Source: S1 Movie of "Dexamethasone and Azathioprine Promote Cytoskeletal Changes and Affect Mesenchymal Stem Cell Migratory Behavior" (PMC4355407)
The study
The authors isolate mesenchymal stem cells from human term chorionic membrane (placenta), culture them for 24 h or 7 days with azathioprine, dexamethasone or the drug vehicles, and examine viability, nuclear and cell shape, actin and focal adhesion kinase distribution, and migration.

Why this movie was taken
It is the control for close-up, short-interval films of protrusion activity. Two panels side by side: left, labelled Control, standard medium without DMSO; right, labelled DMSO 7D, 7 days in medium with 0.5% DMSO, the solvent used for azathioprine. No azathioprine or dexamethasone is present. After culture, cells were detached and replated on fibronectin-coated glass-bottomed dishes. Phase microscopy of live cells, 10x objective, no fluorescent marker; grey levels are optical contrast only. One frame every 10 s for 50 min, 301 frames; the printed clock runs from 00:00:00 to 00:50:00. No scale bar is given.

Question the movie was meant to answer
How do the cell edge and its protrusions behave over 50 min in untreated and in vehicle-treated cells?

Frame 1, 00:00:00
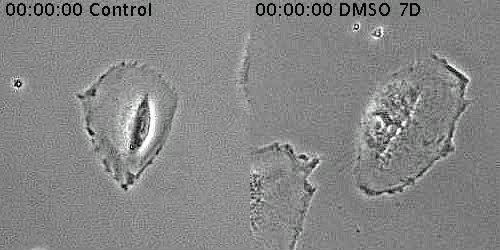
These are mesenchymal stem cells from human placental chorion, replated on fibronectin and therefore crawling or spreading by adhesion. In cells of this type, actin polymerising against the membrane pushes out a thin lamellipodium. Integrins grip the fibronectin and signal through focal adhesion kinase, and myosin pulls on these anchors. Where a protrusion fails to attach, it lifts and folds back as a ruffle. The film asks how this cycle runs in untreated cells and after seven days in the solvent alone, the baseline for judging azathioprine.

All the cells are already attached and spread. The control cell has a compact, spindle-shaped body, thick enough to carry a bright phase halo, inside a thin lamella that surrounds it. Its flanks are beaded with dark thickenings, probably small ruffles, and draw out to two corners that are likely anchored by adhesions; the rounded margin opposite is thin and nearly bare. The main DMSO cell looks polarised too: its granular, organelle-rich body sits to one side, edged on the lamella side by a broken bright line, and a broad lamella on the other side ends in a thick dark rim, the likely protrusive front. Its neighbour, partly out of view, carries knobby folds at a corner, consistent with ruffling. A single frame cannot show which edges are advancing, and so few cells cannot establish a solvent effect.

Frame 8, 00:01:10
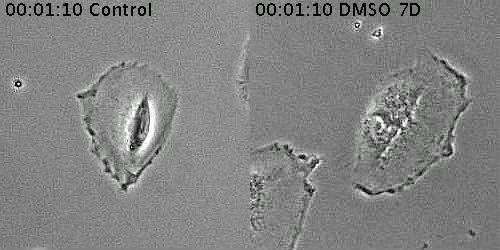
The DMSO cell is remodelling its margin faster than it is moving: in 70 s its ruffles reshape while the body and most of the front hold position. One corner of the front changes from a jagged point to a rounded fold with a paler centre by about 40 s and keeps that form, probably a lamellipodium that lifted and curled back. The thick ridge at the upper corner thins and becomes kinked, while the lower end of the dark rim creeps outward along the flank. This suggests that actin assembly and membrane folding are local along one edge, and that adhesions hold most of it in place.

The control cell keeps its outline and anchored corners; only its small marginal thickenings rearrange, which fits ruffles better than fixed adhesions.

Specks crossing the DMSO cell's edge keep drifting steadily beyond it, so they are probably particles in the medium rather than shed cell material. Neither cell shows clear net migration yet.

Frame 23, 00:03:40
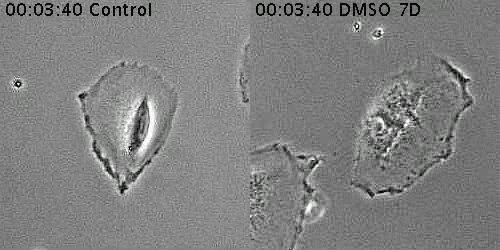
The DMSO cell is changing how its margin is held more than where it lies. Its lower rim, a smooth curve at 01:10, becomes a chain of short concave arcs meeting at points by about 02:50, and the front corners sharpen in the same way. Such scalloping is typical where the edge bows inward under actomyosin tension between adhesions, so the points are probably anchored sites, though no adhesion is visible here. The paler rounded fold on the front flattens back into the rim, so it was transient, as expected of a ruffle. The lower end of the rim inches outward, while the ridge at the upper corner shortens and thickens.

In the control cell, beads along one lower side merge into longer dark bands as that edge straightens, suggesting small ruffles joining along a taut margin. Its corners and body hold position.

The bright ringed body beside the neighbouring cell appears only in the last frame, with out-of-focus rings; it is more likely drifting material than a bleb.

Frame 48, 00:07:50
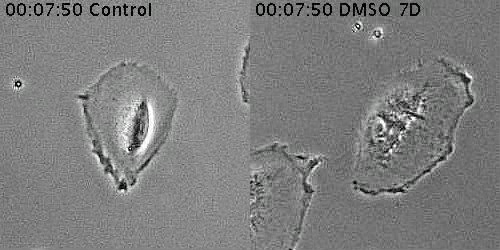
The DMSO cell relaxes the scalloped edge it had built, while its overall footprint barely changes. Along the lower rim, the sharp corner blunts and draws in slightly by about 05:40, and the short arcs merge into a smoother, nearly continuous dark band by 06:30. Probably some anchor points released while actin-driven protrusion filled the hollows between them. Parts of the dark rim also drift inward from the edge while new rim appears outside them, as ruffles do; adhesions held to the fibronectin would stay put. Many of the points I suggested were anchors may therefore have been folds. At the upper front, the spiky corners round into lobes and the thick ridge becomes thinner and kinked by 07:50, so ruffling continues there. Granules in the cell body rearrange, consistent with organelle movement, and the body as a whole creeps toward the front by only one or two per cent of the cell's width.

The control cell changes mainly at its lower tip, where the single point becomes two with a notch between them from about 06:30, perhaps a partial loss of anchorage. Its side corner ends as a short spike, but its body stays put.

The ringed body left the neighbouring cell by 04:20, confirming drifting material rather than a bleb.

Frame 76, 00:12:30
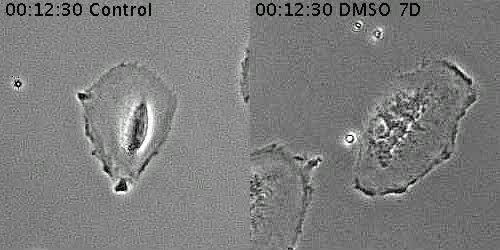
The control cell now concentrates its edge activity at its two corners, while its body and outline stay put. The side spike thickens into a dark knob by 11:00, and the split lower tip merges into one compact, bright-haloed mass by 12:30. Greater optical thickness there suggests membrane and cortex piling up, probably as upright ruffles or partly collapsed protrusions over points still held to the fibronectin. Because the tip closed up without pulling back, the notch I read as possible loss of anchorage was more likely a transient fold.

The DMSO cell straightens its kinked upper front into a taut dark band by about 10:10, and the adjoining corner pushes slightly outward. Its lower rim regains straighter segments between corners, so the relaxed edge was temporary, consistent with shifting protrusion and tension. The neighbour's flank fills its concavity and loses its bulge, while its knobby corner persists.

The bright ringed body crosses from open medium to the DMSO cell's edge between 11:00 and 12:30, so the cell did not extrude it.

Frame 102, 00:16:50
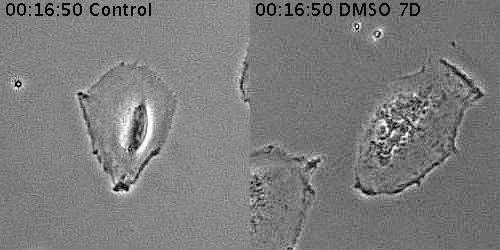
The DMSO cell is probably stretching its front between strong corners: protrusion carries the upper corner outward while tension keeps the edge between corners taut. That corner sharpens from a blunt lobe by 13:10 and reaches farther out by 14:00. The dark band behind it kinks and thickens at 14:40 to 15:20, then lengthens into a thin, straight bar by 16:50, as if a ruffle rose and flattened again. The flank below stays concave between this corner and the next, which also juts out slightly. The lower rim smooths into an almost continuous curve, then grows a small tooth by 16:50. The granular body follows, but slowly, creeping toward the front by one or two per cent of the cell's width in these four minutes, so the edge reshapes much faster than the cell migrates.

The control cell relaxes the thickened structures at its corners. Its lower mass shrinks and flattens from about 15:20, and its side knob thins as the adjoining flank straightens. Both corners stay put, supporting transient folding over held sites.

The ringed body passes across the DMSO cell and away by 14:00, so it was floating above it.

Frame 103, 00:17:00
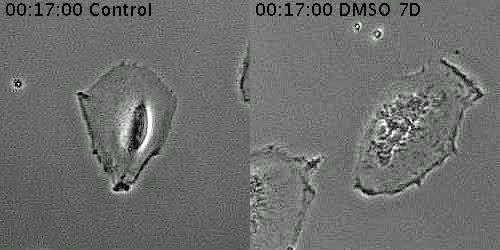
Neither cell visibly changes its adhesion or shape in these 10 s. The overall darkening of the control panel affects the empty background as well as the cell, so it reflects illumination rather than thickening of the lamella.

The control cell keeps its dark mass at the lower tip, its side corner and the taut flanks between them. The DMSO cell keeps the straight bar at its upper front, the outstretched corner and the small tooth on its lower rim, so these features last beyond a single frame.

This stillness fits the slower pace seen so far, in which folds and corners reshaped over tens of seconds to minutes. Actin subunits and adhesion proteins probably keep exchanging within these structures, as is known from labelled cells of other types, but phase contrast shows only the net shape, where protrusion and contraction seem nearly balanced for now.

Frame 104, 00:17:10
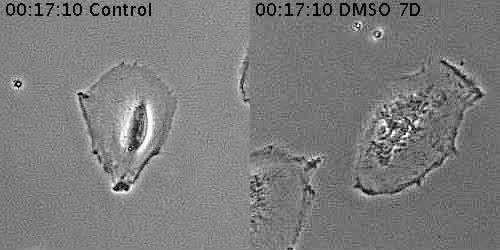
The control cell keeps its shape and grip through these 10 s. Its background returns to the earlier brightness along with the lamella, which confirms that the darkening at 17:00 came from the illumination and not the cell. The more even halo around its body appears with the same shift, so I would not read it as the body thickening or rounding. The compact mass at the lower tip, the side corner and the straight dark flank leading to the tip all persist, consistent with a margin held under steady tension between anchored sites.

The DMSO cell likewise keeps its straight upper bar, outstretched corner and scalloped lower rim. Its granules look slightly rearranged, possibly through organelle movement, but the difference is too small to separate from frame-to-frame variation. The dark speck beside its upper front shifts along outside the edge while the edge stays put, so it is probably drifting material and not part of a protrusion.

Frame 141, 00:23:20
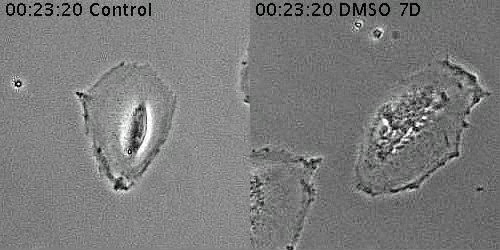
The DMSO cell subdivides and sharpens its front margin, probably by forming new holds between older corners. The lower rim pushes outward at its tooth by about 18:00, and the tooth becomes a blunt corner with a straight band on one side; it then smooths away as the rim straightens by about 22:00. A small spike appears midway along the concave flank by 19:10 and stays for over four minutes while the margin on either side bows inward, as expected of edge tension acting around an anchor. The corner below it sharpens outward. The upper bar bends, thickens and becomes knobby by 22:20, so ruffling resumes there, and its corner draws out a fine tip. Organelles gather into a narrower band along the cell's long axis, leaving a clearer lamella, where a faint line behind the sharpened corner may be a fold or an actin bundle.

The control cell relaxes one lower flank: its dark straight edge thins and rounds out by 21:20, probably through local protrusion as tension eases, so the tension I called steady was temporary. Its tip mass shrinks again while its side corner lengthens into a spike. Both bodies creep by about two per cent of a cell width, the control's toward its lower tip.

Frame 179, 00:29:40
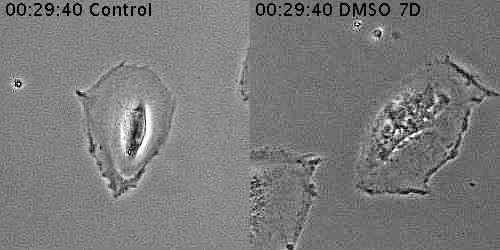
The DMSO cell is probably redistributing its holds, pushing out a corner on the lower rim while older ones weaken. A small knob at 24:20, at the site where the earlier tooth had smoothed away, extends into a sharp corner by 27:30, farther out than before. The same place on the rim protrudes repeatedly, so it may keep some adhesion or actin-assembly bias. The rim then pulls into a straight bar on one side and a concave arc on the other, as expected of edge tension around an anchor. The mid-flank spike blunts and the old corner beside it rounds, so those holds probably loosened. The upper bar thickens by 27:30, likely as a ruffle, then flattens into a straight band running into the outermost tip, which lengthens until it reaches the edge of view by 29:40. The faint line in the lamella is lost by about 25:30, favouring a transient fold over a lasting actin bundle. The broken bright line bordering the organelle-rich body since the start joins into a continuous ridge by about 28:00, perhaps a membrane fold or thickened body margin. The body creeps on toward the front and outer tip by two or three per cent of the cell's width.

The control cell spreads its compact tip mass, then extends it as a thin, jagged point by 28:40, the first clear advance of a tip that had held its place until about 27:00. Its body shifts only slightly.

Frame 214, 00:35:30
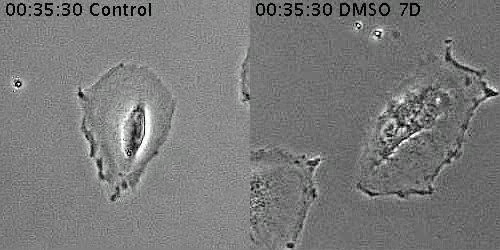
The DMSO cell is sending out a narrow protrusion from its upper corner, probably by local actin assembly while the margin beside it stays under tension. The upper bar kinks and breaks into knobs at 30:40 to 31:40, as in ruffling. From 33:30 the corner then extends as a thin horn, and the edge running from it toward the outer tip bows inward. That tip thickens into a dark wedge, which could mean tension converging on a firm hold, but its end lies at the edge of view, so its anchorage cannot be judged. The old corner below the mid-flank juts out again at 31:40 to 32:40 before blunting, so its earlier rounding did not mean it had fully let go. The lower corner persists. The ridge bordering the organelles narrows and lengthens, which suits a lasting fold or body margin, though an actin bundle is possible. The organelle-rich body advances toward the front and outer tip by about four per cent of the cell's width, faster than in earlier intervals, so the cell is crawling beneath its changing edge.

The control cell shifts its ruffling to the flank between its two corners, where dark thickenings separate into scallops. Its tip breaks into small knobs, and the bright border behind it fades, suggesting that the lamella there flattened. Its body hardly moves.

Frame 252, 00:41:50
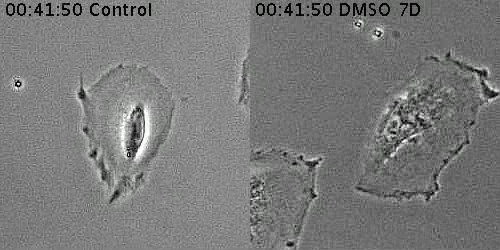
The DMSO cell withdraws its narrow horn and replaces it with a broader edge. The horn shortens by 36:30. From 37:40 a dark rim appears on the cell-body side of it and becomes a new small corner, while the hollow on the other side fills toward the outer tip. The horn was therefore short-lived; probably actin assembly widened along this edge as tension there eased. The outer wedge thickens, but it still meets the edge of view, so whether its end holds or moves is unseen. The lower corner swells into a knobby double fold by 40:50 and pushes slightly outward, and the flank above it straightens up to a persistent mid-flank point. The ridge beside the organelles shortens and fades in places, which suits a membrane fold better than a stable actin bundle. The body keeps pace with this widening front, advancing by about five per cent of the cell's width.

The control cell gathers its scattered tip knobs into a wedge by 38:40, then draws it into a sharp, streaked point. Its side corner grows a fine spike by 40:50, perhaps a filopodium, while the flank between becomes more separated scallops. Its body shifts one or two per cent of a cell width, toward the tip.

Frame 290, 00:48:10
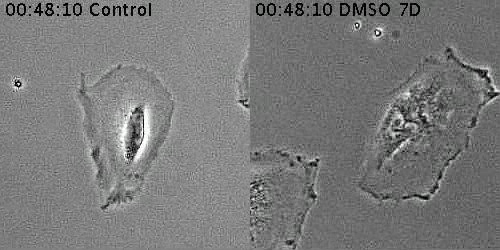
The DMSO cell is smoothing its outer margin, probably because actin-driven protrusion fills the hollows between holds as some corners lose their grip. The narrow neck behind the outer tip fills with lamella by 44:00 to 45:00, and the dark wedge then thins, though its end remains at the edge of view. On the lower flank the hollow fills gradually, the knobby double fold shrinks to a blunt corner by 46:00, and the mid-flank point flattens by 48:10. The corner on the cell-body side of the lower rim also draws in slightly from about 46:00. By contrast, the upper corner lengthens into a new knob-ended horn from 46:00, with a taut, inward-bowed edge between it and the next corner toward the outer tip. The ridge beside the organelles survives, so its earlier fading did not mark its loss. The body advances by a further four per cent or so of the cell's width, and the thin rear margin follows it, so this is crawling and not just stretching of the front.

The control cell spreads its sharp tip into a broad, jagged foot that reaches outward, while its side knob thins and the flank scallops merge into fewer, longer bands, as ruffles probably flatten. Its body shifts by less than one per cent of a cell width, so for now the foot advances ahead of it.

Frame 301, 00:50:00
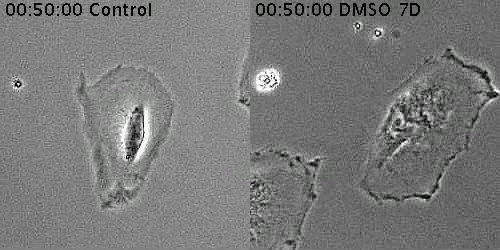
The DMSO cell turns its second narrow horn back into a broader front, repeating what it did with the first about 13 minutes earlier. Between about 48:50 and 49:40 the inward-bowed margin beside the horn fills and straightens, and by 50:00 the horn is a blunt corner on a nearly continuous dark band reaching the outer tip. Actin assembly probably pushed the lamella outward between two holds while edge tension eased. A slight mid-flank corner remains, so that site was not entirely lost when it flattened.

The control cell loses the dark thickening on its side flank by about 49:20, leaving a smoother band, as expected of a ruffle settling back. Its foot blunts, and its side corner thickens below a fine spike.

The bright round body crosses open medium within 20 s, far too fast for crawling, so it is floating.

Both cells ruffled and reshaped throughout the 50 minutes while crawling slowly: the DMSO cell's body ends about a fifth of a cell width ahead of where it began, the control's about a tenth. This few cells cannot show whether DMSO alters that cycle.

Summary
These placental mesenchymal stem cells remodel their edges within minutes while crawling slowly. In both, dark thickenings repeatedly form at the active margin and move inward as new edge appears outside them. This is how ruffles behave, and adhesions fixed to fibronectin would not; in other motile cells, actin assembled at the edge likewise flows rearward (PMC7407199). In the DMSO cell, the lower rim relaxes its scallops by 07:50, then pushes out in steps near 18:00 and 27:30 at one site that first shows as a tooth. The upper front straightens by 16:50. Narrow horns extend by 35:30 and after 46:00, each giving way to broader edge within minutes, while the outer tip lengthens to the edge of view by 29:40. The control cell folds and flattens ruffles at two held corners until about 27:00; its tip then advances by roughly a fifth of the cell's length and becomes a broad foot by 48:10.

Relative to stationary specks, the DMSO cell's organelle-rich body advances throughout, by about a fifth of the cell's width, and its rear margin follows. It moves about half as fast again after 20:00, turning toward the outer tip. The control body shifts about a tenth of a cell width toward its tip.

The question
Partly answered. In both conditions, the edge stays active throughout: ruffles and corners form and relax over tens of seconds to minutes, above a slow, steady net displacement (00:00:00 versus 00:50:00). The untreated cell ruffles mainly at two corners and the flank between them (17:10, 35:30), then advances one corner (28:40 to 48:10). The DMSO cell works a longer front, adding corners and transient horns (35:30, 48:10) that become broad edge (41:50, 50:00). Seven days in DMSO therefore did not abolish protrusion or crawling in this cell. One main cell per panel cannot show whether the differences come from DMSO or normal variation, and phase contrast cannot identify adhesions or actin.

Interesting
1. The DMSO cell's upper corner makes two horns about 13 minutes apart, each replaced by broad edge. A horn might scout a site before the lamella fills in. The repetition is clear; that role is a guess. Actin and paxillin reporters, with Arp2/3 or formin inhibition, could test it.

2. Both cells keep one margin thin and quiet while the other ruffles, and each body moves toward the active side or tip. This suggests stable front–rear polarity, with moderate confidence for so few cells. Longer tracking with a Rac activity sensor, plus local photoactivation of Rac at the quiet margin, could test it.

3. A bright line borders the DMSO cell's organelles on the lamella side from the first frame, broken at first, a continuous ridge by about 28:00, and shorter but present at the end. The control body stays compact and strongly haloed. The ridge could be a membrane fold, an actin bundle or the nuclear border; I am unsure which. Membrane, actin and nuclear dyes with confocal sections would distinguish them, and many cells would show whether body thickness differs with DMSO.

